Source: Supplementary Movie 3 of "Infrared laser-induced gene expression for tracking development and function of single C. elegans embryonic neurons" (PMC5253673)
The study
The authors use an infrared laser to warm one precursor cell in a living C. elegans embryo, switching on a heat-shock-driven gene in that cell and its few descendants, so that single cells can be followed as the nervous system forms.

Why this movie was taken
It is one of several examples of following labelled cells without cell-specific promoters. The precursor ABplpaaaa was heated at the AB128 (about 200-cell) stage in an embryo with no guidance mutation stated. Grey-scale fluorescence is membrane-targeted mCherry (myr-mCherry, hsp-16.2 heat-shock promoter). Expected labelled cells are the neurons SAAV, AWC and DB1 and the excretory duct cell; coloured text names them. The fluorescence is shown twice, annotated (left) and unannotated (right), each with a main view, a top X-Z projection above and a side Y-Z projection at left. A transmitted-light view is at far right. Spinning-disc stacks were taken every 5 min; the clock (h:min after fertilization, approximated from comma stage at 07:10) runs from 05:10 to 07:55. No scale bar is visible.

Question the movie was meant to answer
How do the labelled cells change in position and shape over this period, and when and where do the neurons grow processes?

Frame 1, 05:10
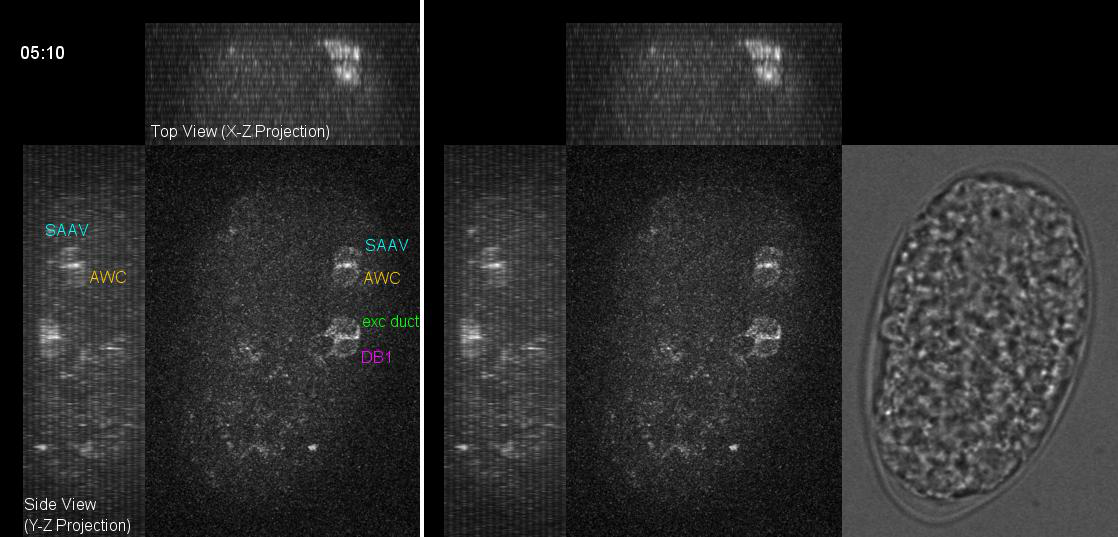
The system is one small lineage inside a living worm embryo. Its precursor, ABplpaaaa, was warmed by laser so that only it and its descendants make membrane-bound mCherry. Two division rounds would yield four cells with very different fates. From other work, SAAV is a head interneuron of the nerve ring, AWC is an olfactory neuron with a dendrite to the nose and an axon in the ring, and DB1 is a motor neuron that drives dorsal body muscle. The excretory duct cell is not a neuron; it becomes a tube that helps drain fluid from the body. The movie asks how these close relatives separate, take up position and, in the neurons, grow processes.

At 05:10, about two hours before comma stage, the embryo is still an unelongated ovoid filling its eggshell. All four labelled cells are already present as two touching pairs, SAAV with AWC and the duct cell with DB1, which fits two sets of sisters born recently. Each pair's shared border is brightest, as expected where two labelled membranes lie together. The neurons are rounded, with no clear axon or dendrite; the duct cell's edge is more ragged. mCherry is dim, probably still accumulating, and the scattered specks elsewhere are probably autofluorescence or weak off-target expression.

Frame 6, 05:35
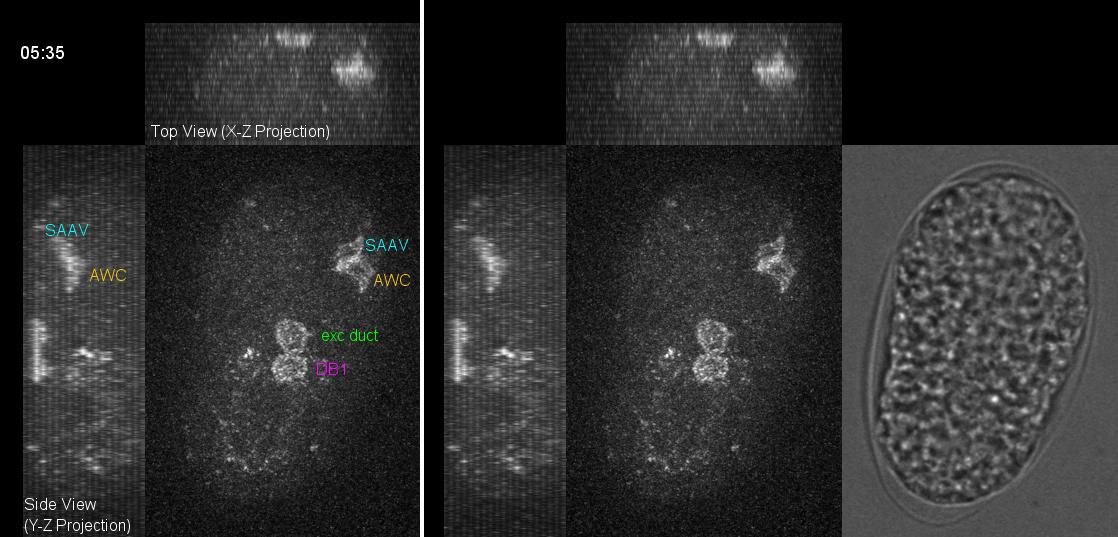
The duct cell and DB1 are moving together over the embryo's surface, while SAAV and AWC stay lateral, so the lineage is splitting by fate before any axon appears. Over 25 minutes the duct–DB1 pair crosses from the flank toward the middle of the imaged face, roughly a quarter of the embryo's width. The depth projections show the pair spread just under the surface. Whole-embryo rotation is unlikely, since SAAV and AWC barely shift. This face is probably ventral: both cells end up near the ventral midline, and in other work ventral neuroblasts converge there around this stage. The pair is ragged and stretched along its path early, suggesting active crawling, although neighbours could also carry it. By 05:35 the two cells are rounder, with a narrower contact.

SAAV and AWC change from rounded to wedge-shaped, with short pointed corners, and the pair now lies obliquely, AWC deeper. These corners may be early protrusions or packing by neighbours; neither looks like an axon or dendrite.

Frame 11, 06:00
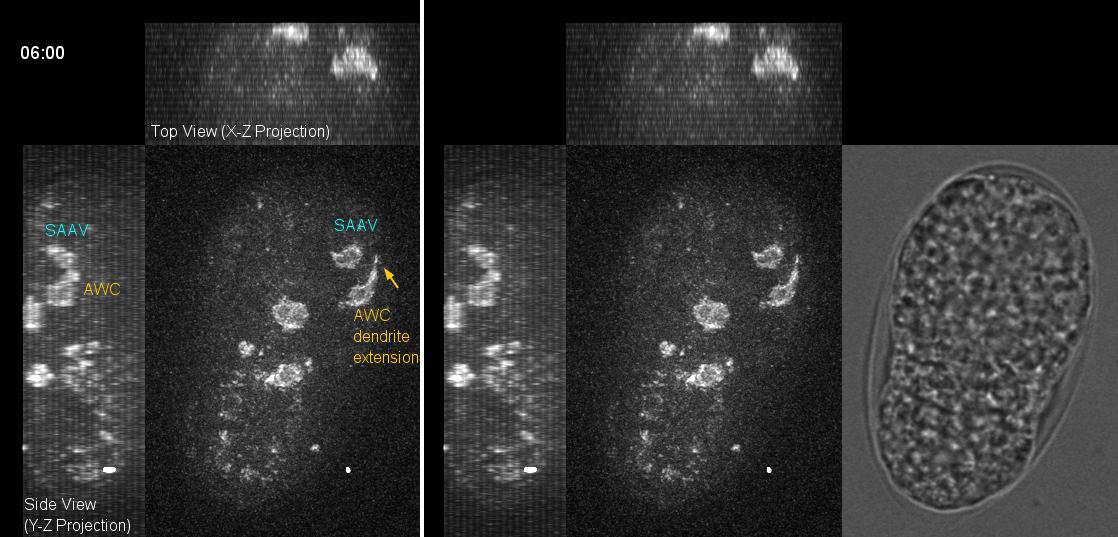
AWC is polarizing into a sensory neuron: by 06:00 it has a thin process pointing toward the head, annotated as its dendrite. Its cell body shifts tailward first, mostly by 05:45, as the cell peels away from SAAV and becomes spindle-shaped. Its head-facing end hardly moves until it sharpens and advances slightly at the last time point. Much of the early lengthening therefore seems to come from the body moving away from a nearly stationary tip. Other amphid dendrites are known to grow with anchored or towed tips, but no anchor is visible here. SAAV stays compact and nearly in place, without a clear process.

The duct cell and DB1 also lose contact, by about 05:45. The duct cell does most of the moving, headward along the probable ventral midline; it is angular while detaching, then rounds up. DB1 shifts only slightly tailward and widens sideways with short, changing points, probably exploratory protrusions rather than an axon. All four sisters are now apart, so each can follow its own local cues.

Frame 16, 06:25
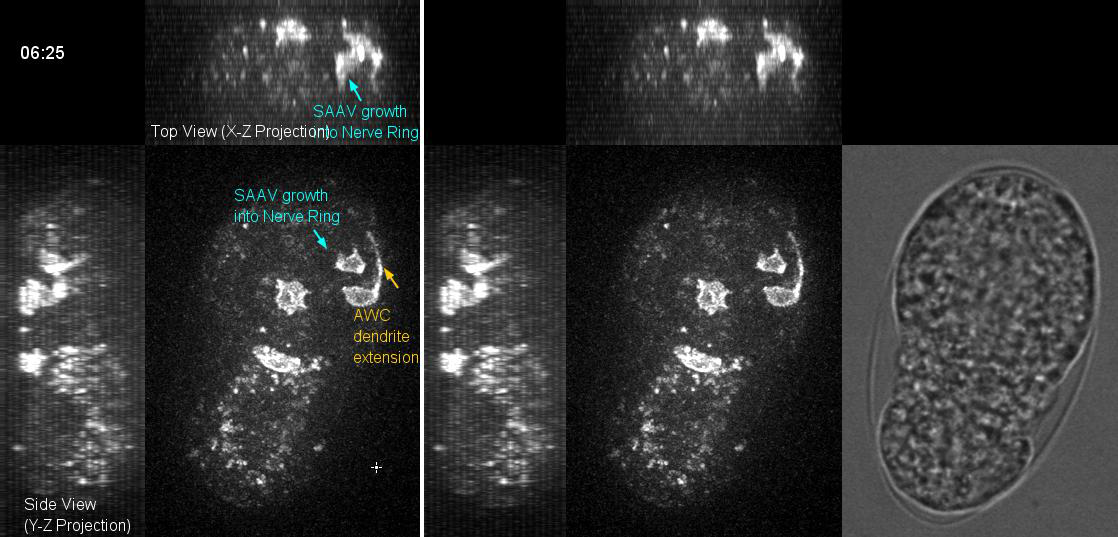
SAAV has now begun its axon, sending a thin process inward from the head surface toward where the nerve ring will form. The process first shows clearly at about 06:20 in the side projection and is longer at 06:25. Because it grows in depth, SAAV still looks like a small angular cell face-on. The ring and the guidance cues are unlabelled; in other work, pioneer neurons and glia help guide early ring axons.

AWC's dendrite lengthens and curves headward beneath the surface, with nearly all of the advance after 06:15. The cell body now barely moves, so unlike the first lengthening, this phase comes from tip advance. That could be active growth or towing: in other work, the clustered amphid dendrite tips are attached to the headward-moving epidermis and carried by it (PMC6400498).

DB1 stretches sideways: a slender extension at 06:05 is replaced within five minutes by a broader cell, then by a slanted spindle. The cell leans toward the extended side by 06:20 but is nearly back in line at 06:25, which suggests exploratory protrusion more than sustained crawling or a stable axon. DB1 and the duct cell both drift headward by a similar amount, so the surrounding tissue may be carrying them. The duct cell also becomes star-shaped, probably probing its neighbours. The embryo is narrowing behind the head as its body begins to reshape.

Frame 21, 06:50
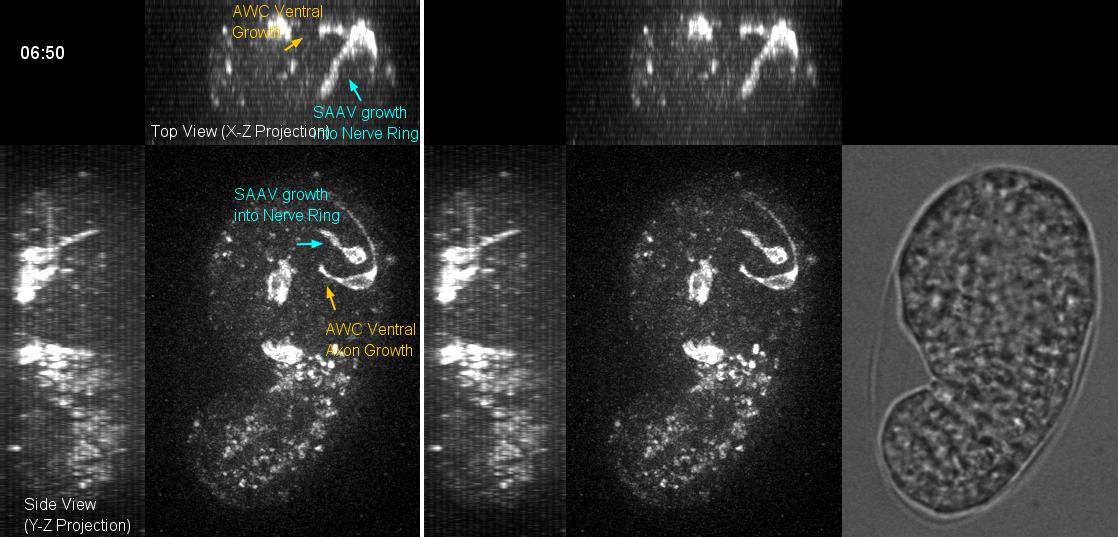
AWC now becomes fully bipolar: with its dendrite already reaching toward the nose, it sends out an axon from the opposite, ventral side of its body. That side is already pointed at 06:30, a short process is clear by 06:40, and most growth comes by 06:45. The axon stays shallow, heading toward the midline and curving headward. In other work, netrin and Robo signalling help guide amphid axons ventrally before they enter the nerve ring; neither is labelled here. The dendrite continues lengthening, mainly before 06:40.

SAAV's axon follows a different route, dipping deep, headward and toward the midline. From 06:35 it lengthens into a straight process while the body loses its corners and becomes teardrop-shaped.

The duct cell loses its star shape and elongates head-to-tail, possibly an early step toward its tubular form. DB1 becomes more compact, with changing short points but no stable axon. The notch deepens on one side only, so the body is bending and has probably rolled partly onto its side, making this view more ventrolateral.

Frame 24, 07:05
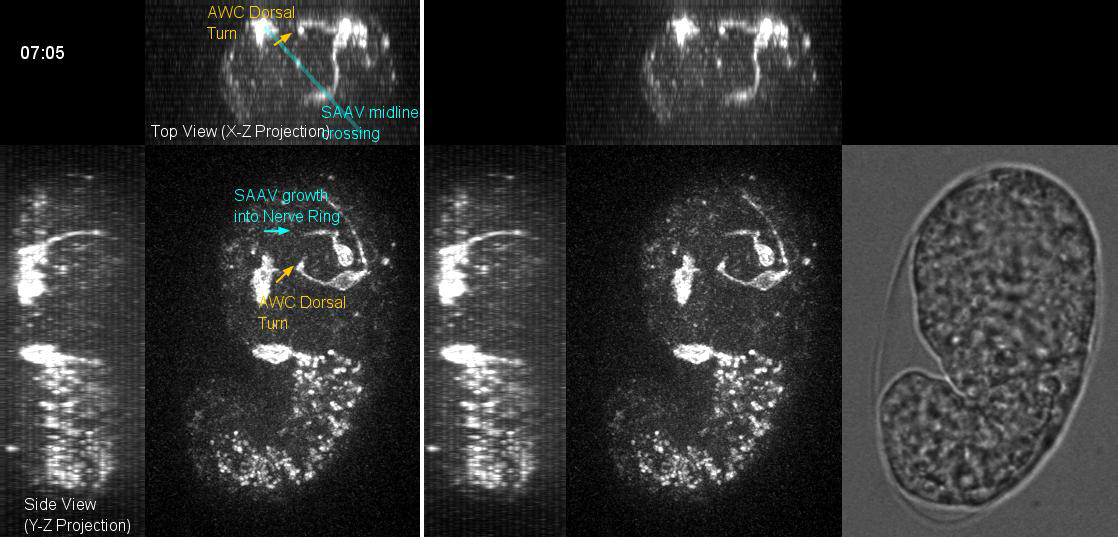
SAAV's axon crosses the midline inside the head, joining its side of the forming nerve ring to the other. In the top projection, the tip reaches the authors' midline trace at about 06:55. By 07:00 it bends, and by 07:05 the straight process has become an L with its tip beyond the line. The crossing lies deep, on the far side of the head from the duct cell at the probable ventral midline, so it is probably dorsal. The tilted midline supports the earlier inference of a body roll.

AWC's axon extends headward until 06:55, then hooks inward at 07:00, the authors' "dorsal turn". At 07:05 the hooked end is shorter face-on and no deeper in the top projection, so the growing tip has probably pulled back or changed shape briefly. A switch in guidance near the ventral midline would explain the turn, but the cues are unlabelled.

DB1 smooths into a spindle. A streak runs inward from it in the side projection, but it lies level with the front row of gut granules, so it cannot be called an axon. The duct cell keeps lengthening headward. Granules sharpening in the posterior trunk are probably autofluorescent gut organelles, marking intestinal maturation rather than mCherry.

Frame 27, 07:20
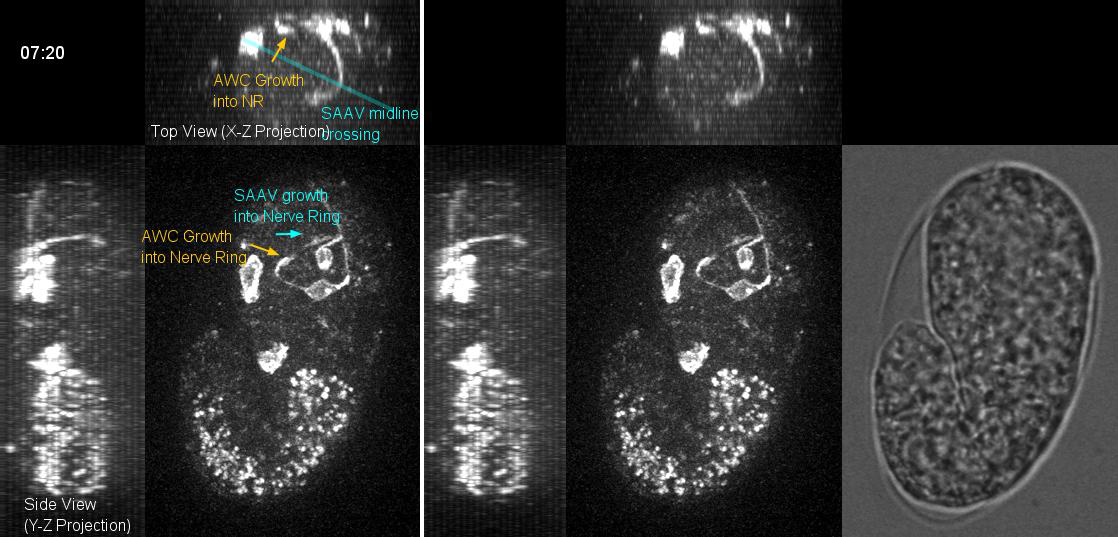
AWC's axon now turns back to enter the nerve ring from the ventral side, a different route from SAAV's, which dipped straight inward from its cell body. The inward hook of 07:05 lengthens steadily into a smooth C, its tip pointing headward at 07:15 and back toward SAAV's axon by 07:20. The tip is still shallow and about a tenth of the egg's length from the nearest part of SAAV's axon. SAAV's axon may help guide it at a distance or later, but no contact is visible and shared cues could guide both.

SAAV's axon gains little length; its L relaxes into a curved arc, probably as the ring takes shape around it, while its cell body rounds. The midline trace tilts further, so the body is still rolling.

DB1 shortens to a compact, pointed cell by 07:15, and no axon can be told apart from the gut granules beside it. The duct cell smooths into a spindle.

The tail advances headward along the ventral side and the gut granules spread into a U. In other work, epidermal actomyosin contraction drives this elongation.

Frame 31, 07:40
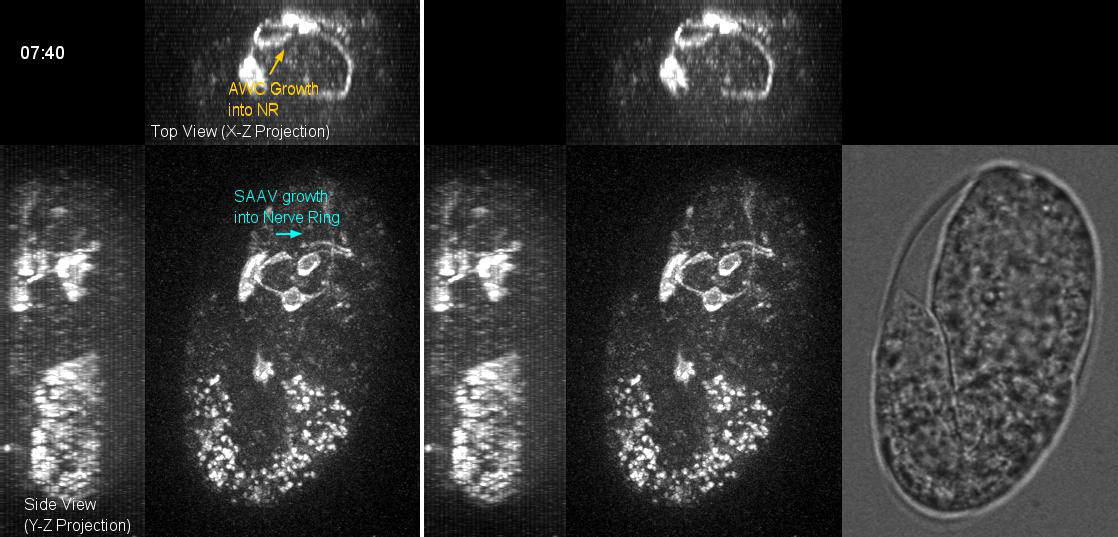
The head rolls abruptly between 07:35 and 07:40, after 15 minutes of steady axon growth. The SAAV and AWC bodies shift together toward the ventral side while the duct cell swings deeper, so this is rotation rather than migration. Muscle twitches are a possible cause: in other work they begin about 430 minutes after fertilization, or 07:10 on this clock (PMC12799128). Five-minute sampling cannot show them.

SAAV's axon lengthens by roughly a quarter between 07:20 and 07:35, and its far end curls back, so it is still growing around the ring after crossing the midline. After the roll the top projection shows it as a wide arc around an unlabelled core, probably the pharynx that the nerve ring encircles. AWC's axon extends modestly along its C-shaped path toward SAAV's; the clearer loop at 07:40 partly reflects the new viewing angle.

The duct cell looks longer and more curved at 07:40, perhaps also partly because it is seen edge-on. DB1 changes from a triangle to a smaller, dimmer star, probably as it turns deeper, and still shows no stable axon. The tail keeps advancing headward and the ventral fold deepens, so elongation continues.

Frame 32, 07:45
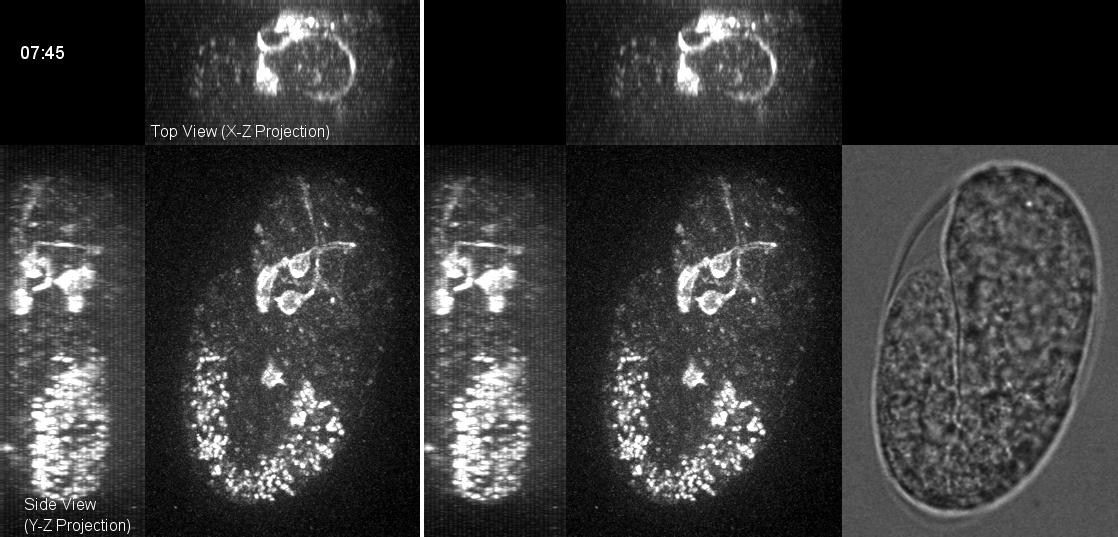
The head rolls further the same way: shallow structures, including AWC's dendrite, shift toward the ventral side, while the duct cell swings inward and slightly deeper. The new angle clarifies the wiring. SAAV's axon collapses to a nearly straight line both face-on and from the side, yet stays a wide, smooth arc in the top projection. It therefore lies in one flat plane across the head, as expected for the nerve ring, and shows little clear lengthening.

AWC's dendrite can now be followed from its cell body almost to the nose, with a bend before it straightens headward. This is mostly a clearer view rather than new growth. AWC's axon still curves inward in the top projection but overlaps the duct cell face-on, so its growth cannot be judged.

DB1 remains a small star without a stable axon. The tail advances headward and the gut's two arms look longer and narrower, so the body continues elongating and folding.

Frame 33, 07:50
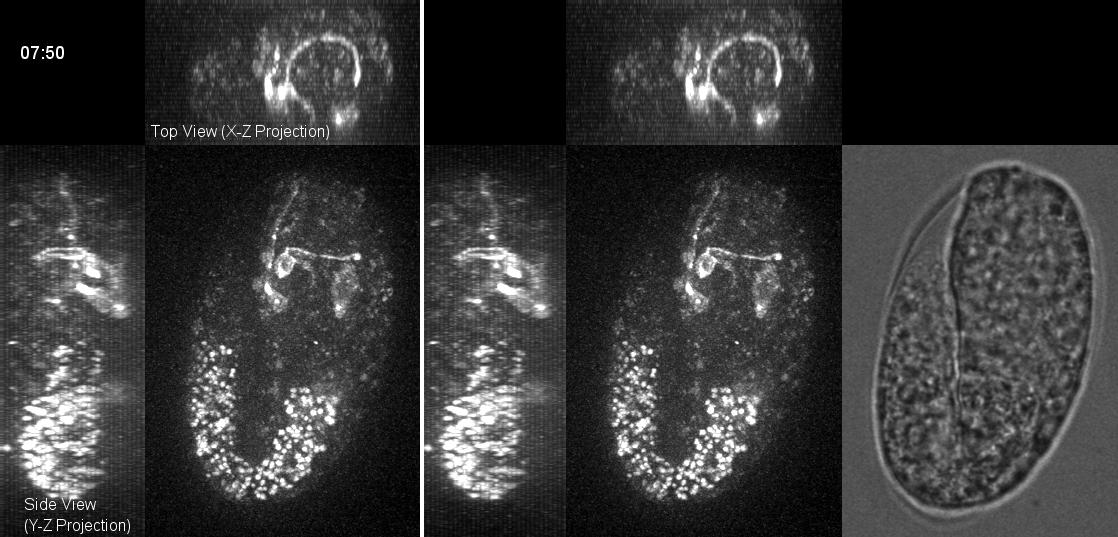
The head rolls much further the same way, roughly a quarter turn in five minutes, and this turns its dorsal side toward us. SAAV's axon swings as a unit: in the top projection its wide arc keeps about the same size but now bows toward the viewer, supporting the earlier inference that it crosses dorsally. More of the axon can be followed, but this may be its newly exposed base, so growth is not clear. Its bright, swollen far end may be a growth cone, or just the axon seen end-on as it turns down into depth.

The duct cell has probably swung underneath, becoming the blurred, dim body on the far side of the head; deep tissue weakens its signal. AWC's dendrite moves to the edge beside the body fold, although the head's own ventral side now faces away from us. A faint, deeper curve opposite SAAV's arc is probably AWC's axon, which would place the two on opposite sides of the ring's core.

DB1's star disappears from view; a deep haze beside the gut is probably DB1, so the roll includes the anterior trunk. The body outline hardly changes, so the embryo is turning within its folded shape. Early muscle contraction is a plausible cause.

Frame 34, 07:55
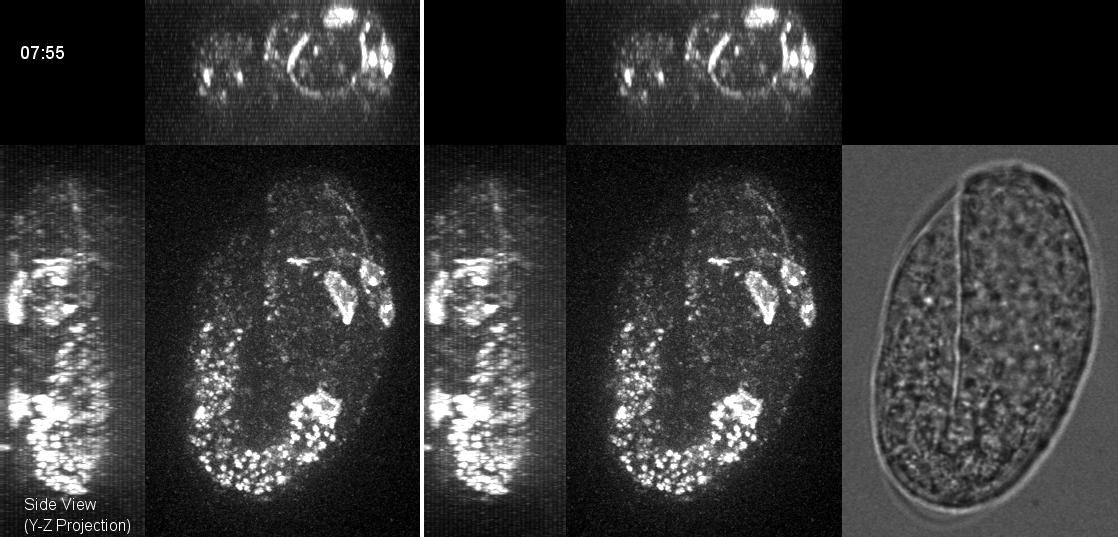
The head has turned over, roughly half a revolution since 07:50, so its ventral side now faces us. The SAAV and AWC bodies and AWC's dendrite move to the opposite edge, while the duct cell surfaces, bright and sharply outlined, confirming that its earlier dimness came from depth. It is elongated and tapers tailward, but no tube lumen can be resolved. DB1 probably reappears as a bright shallow patch beside the gut, so the anterior trunk turns too, although the body outline barely changes. Whether the embryo rolled onward or back cannot be told from one five-minute step. Muscle contraction is the likely driver.

SAAV's axon turns as a unit: its arc now bows away from the viewer, further evidence of a dorsal crossing, and its far end curves round toward the ventral side. Only that shallow end stays bright; clear growth is not evident. AWC's axon probably lies beside the cell bodies but cannot be traced to its tip. By the movie's end, the two head neurons have ring axons, whereas DB1 never shows a convincing one.

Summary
One heated precursor gave four sisters that took separate positions and fates while the embryo folded. At 05:10 they were two touching pairs. By 05:35 the duct cell and DB1 had moved to the probable ventral midline, while SAAV and AWC stayed lateral; by 06:00 all four were apart.

AWC polarized first, with a dendrite toward the nose by 06:00. SAAV's axon entered the head by 06:20–06:25, reached the midline at about 06:55 and lengthened again by roughly a quarter between 07:20 and 07:35. AWC's axon left the opposite side of its cell body at about 06:40, ran ventrally, turned dorsally at 07:00, shortened briefly at 07:05, and curved toward SAAV's axon by 07:20. The duct cell went from star-shaped to elongated, fitting a future tube, though no lumen was resolved. DB1 repeatedly changed shape without a lasting process.

The body bent and elongated, in other work driven by epidermal contraction. From 07:35 the head rolled strongly, probably through early muscle activity, and the axons turned with it. Guidance cues, glia and neighbouring neurons were unlabelled.

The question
The movie answers this clearly for SAAV and AWC and partly for the other two. SAAV stays in the head and grows an axon inward from about 06:20, across the midline from 06:55; 06:25 and 07:05 show this best, and 07:45 shows the arc. AWC moves tailward, forms a headward dendrite by 06:00 (long at 06:25), then a ventral axon from about 06:40 that turns dorsally from 07:00. The duct cell moves to the probable ventral midline, then headward, and elongates, but tube formation is not visible. DB1's early migration is clear, but its axon is not: its extension at 06:05 did not last, and later processes cannot be separated from nearby gut granules. After 07:35, rolling makes further growth hard to judge.

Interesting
First, AWC's dendrite seems to lengthen in two ways: the cell body retreats from a nearly still tip before 06:00, then, from about 06:15, the tip advances past a still body. This could mean anchoring followed by towing or active growth; in other work the moving epidermis carries amphid dendrite tips headward (PMC6400498). I am moderately sure of the sequence, but not the mechanism here. Labelling epidermis and other amphid dendrites, imaging every minute and cutting the tip would test it.

Second, AWC's axon turns into the ring region after SAAV's has crossed, so SAAV may help provide a track. Confidence is low: AWC enters from the ventral side by a different route, the two are still about a tenth of the egg's length apart at 07:20, and shared cues could explain the order. Killing SAAV before 06:20 and tracing AWC's axon would test this.

Third, SAAV's arc keeps its shape through large head rolls from 07:40 to 07:55, suggesting the young ring is already held firmly in the head tissue. I am fairly sure it turns as a unit; muscle as the driver is a guess. Muscle-defective mutants and faster imaging could test both.

